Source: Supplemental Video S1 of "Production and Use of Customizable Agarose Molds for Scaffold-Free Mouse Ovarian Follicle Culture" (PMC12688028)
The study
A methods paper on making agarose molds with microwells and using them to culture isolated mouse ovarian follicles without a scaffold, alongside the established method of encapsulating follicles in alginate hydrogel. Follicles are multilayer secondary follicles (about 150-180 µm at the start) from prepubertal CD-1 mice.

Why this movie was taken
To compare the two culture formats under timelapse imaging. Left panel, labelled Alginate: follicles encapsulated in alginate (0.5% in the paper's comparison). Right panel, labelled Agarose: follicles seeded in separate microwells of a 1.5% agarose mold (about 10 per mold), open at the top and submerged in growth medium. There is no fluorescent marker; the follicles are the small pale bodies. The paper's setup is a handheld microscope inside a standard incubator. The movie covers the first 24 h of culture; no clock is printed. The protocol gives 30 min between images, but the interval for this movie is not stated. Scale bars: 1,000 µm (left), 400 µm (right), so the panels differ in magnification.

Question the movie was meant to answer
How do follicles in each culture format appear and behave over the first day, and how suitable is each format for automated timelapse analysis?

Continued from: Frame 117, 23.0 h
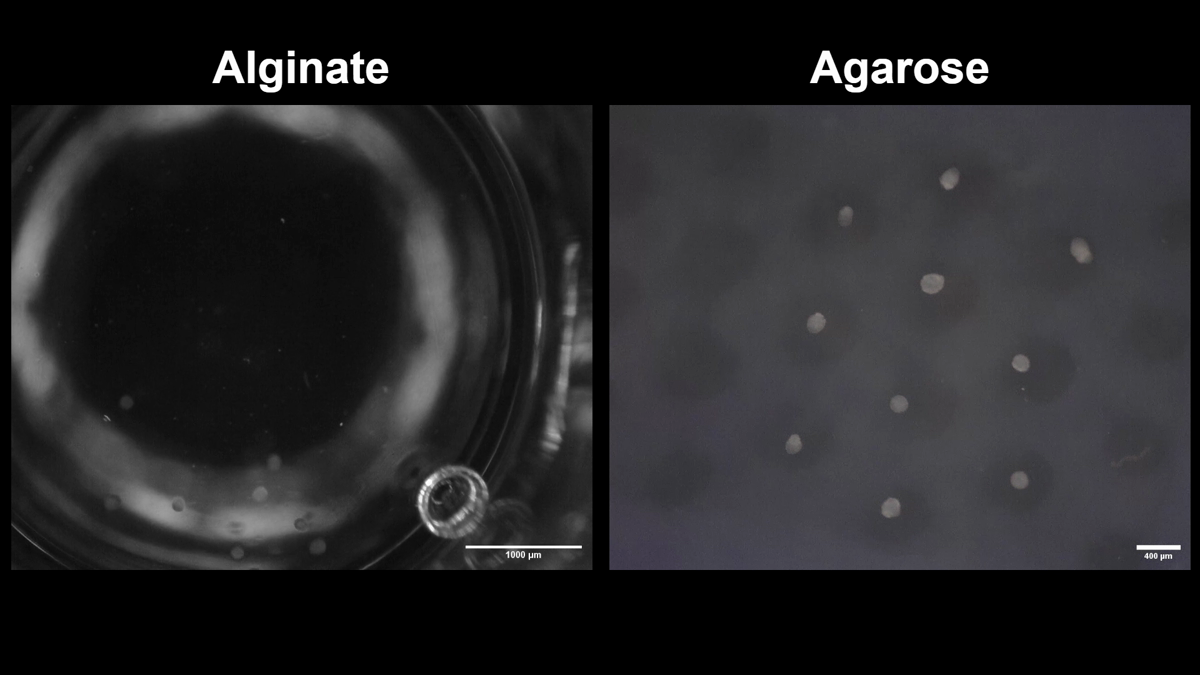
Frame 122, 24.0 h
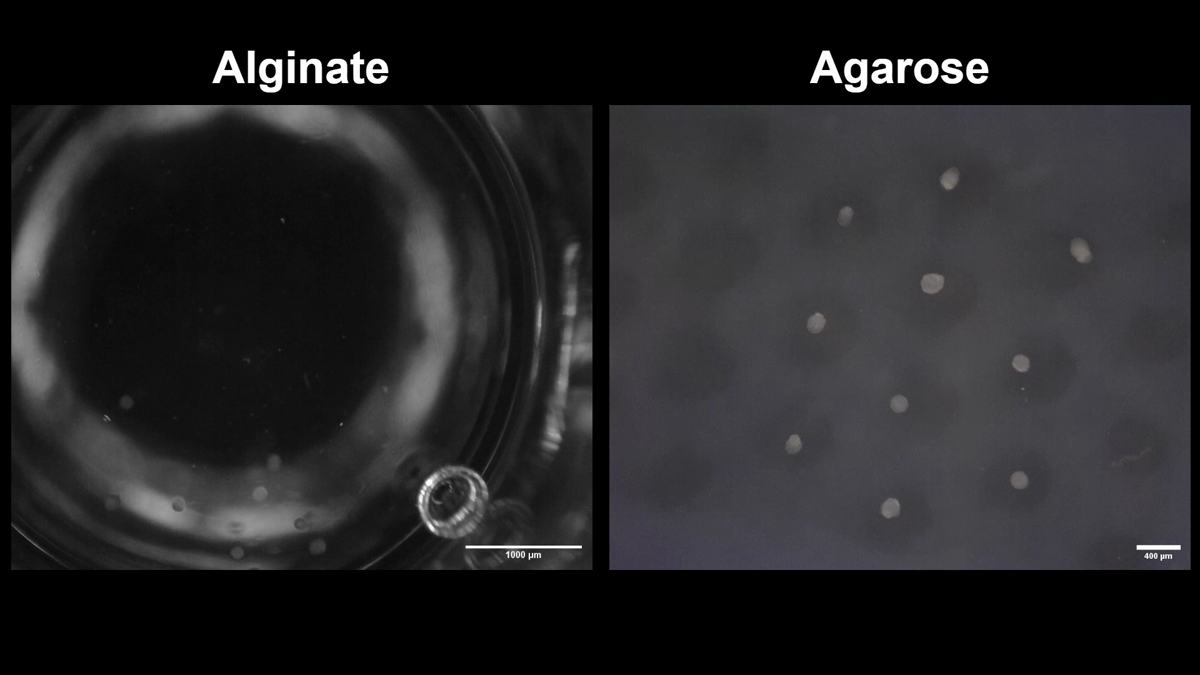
The follicles end the first day at rest. In agarose, the upper-left follicle has stopped creeping, so its shift was probably a small roll or slide into a stable position. All ten keep their wells, and several remain elongated or knobbly, so attached tissue was not fully drawn in. In alginate, the gel is still resting, and its eight visible follicles hold their arrangement.

None of the visible follicles shows granulosa outgrowth or breakdown, which fits both environments preserving their architecture. At least four agarose follicles end the day about 8 to 13 µm wider, roughly 5 to 9%, while one smooth round follicle did not change, so magnification did not drift. Dividing granulosa cells are the likely cause, and growth of about 10 µm in 24 h is known for isolated mouse follicles [PMC13328156]; rounding up could contribute. Unresolved oocytes leave true health unknown.

The clear difference is mechanical: this alginate gel repeatedly carried its follicles across the view, whereas agarose wells allowed shifts of only some 45 µm at most and kept all ten separate and traceable, making them better suited to automated timelapse analysis.

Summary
Each secondary follicle is an oocyte fed through gap junctions by layers of granulosa cells inside a basement membrane, and this exchange depends on the sphere staying intact. Alginate preserves the sphere by surrounding it; agarose does so by giving cells little to grip. About ten follicles were present in each format, and those in view stayed compact, without visible outgrowth or breakdown.

The alginate gel carried its follicles as passengers. By 0.4 h it had spun about half a turn and left the middle, then swung both ways until about 3 h and mostly rested from 3 to 12 h apart from small turns. It slid 1.6 mm by 12.9 h, shifted repeatedly from 15.3 to 16.5 h, and turned 27 degrees by 19.8 h, then rested. A bubble in the gel shrank ever faster and was gone by 16.9 h, probably dissolved. All ten agarose follicles kept their wells, though most shifted 10 to 45 µm within them; some became smoother, and at least four widened by about 8 to 13 µm.

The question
The movie answers this partly. It is clear on tracking for these two samples: agarose follicles can be identified by well at 0.0, 6.1, 15.1, 16.3 and 24.0 h, whereas alginate follicles change place between these frames, fade against the rim (16.3 h), overlap, and number only about eight in view at 24.0 h. Agarose therefore suits automated analysis better here. An earlier agarose mold was press-fitted to its well to stop it moving [PMC11274170], so an anchored gel might do as well. On behaviour, both formats kept follicles compact for a day. The movie does not show which better supports growth or oocyte health: oocytes are unresolved, and the scale bars give alginate follicles only about 115 µm against 165 µm in agarose, so the groups or their calibration differ. Four alginate follicles also seemed to widen by 5 to 8 µm in the first 13 h, less certainly because the gel changed depth. In earlier work agarose follicles were larger than alginate ones by day 2 [PMC11274170]. Images are held over several frames, about half an hour each in alginate and 40 min in agarose, so faster events are invisible.

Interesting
First, some agarose follicles smoothed: the two-lobed one loses most of its cleft during the day, without moving or turning, and a neighbour's knob shrinks by more than half. Attached theca or stromal cells may be compacting by actomyosin contraction. Confidence is high for smoothing, low for cause. Test with blebbistatin, actin labelling and three-dimensional imaging.

Second, follicles moved slowly inside their wells: one crept about 35 µm after 20.8 h, and another shifted and turned by about 20 µm between 15.5 and 18 h. They may have rolled passively, or remodelling of attached tissue may have changed their balance. The movements are fairly certain, their cause unknown. Compare live and fixed follicles, with and without attached stroma, and track surface beads.

Third, two alginate follicles changed apparent separation from roughly 140 to 290 µm during gel movements. Tilt is likely, but real deformation could alter mechanical load and the exchange of secreted factors. Confidence in deformation is low. Track embedded beads in three dimensions, then compare growth and YAP localisation in anchored and free gels.

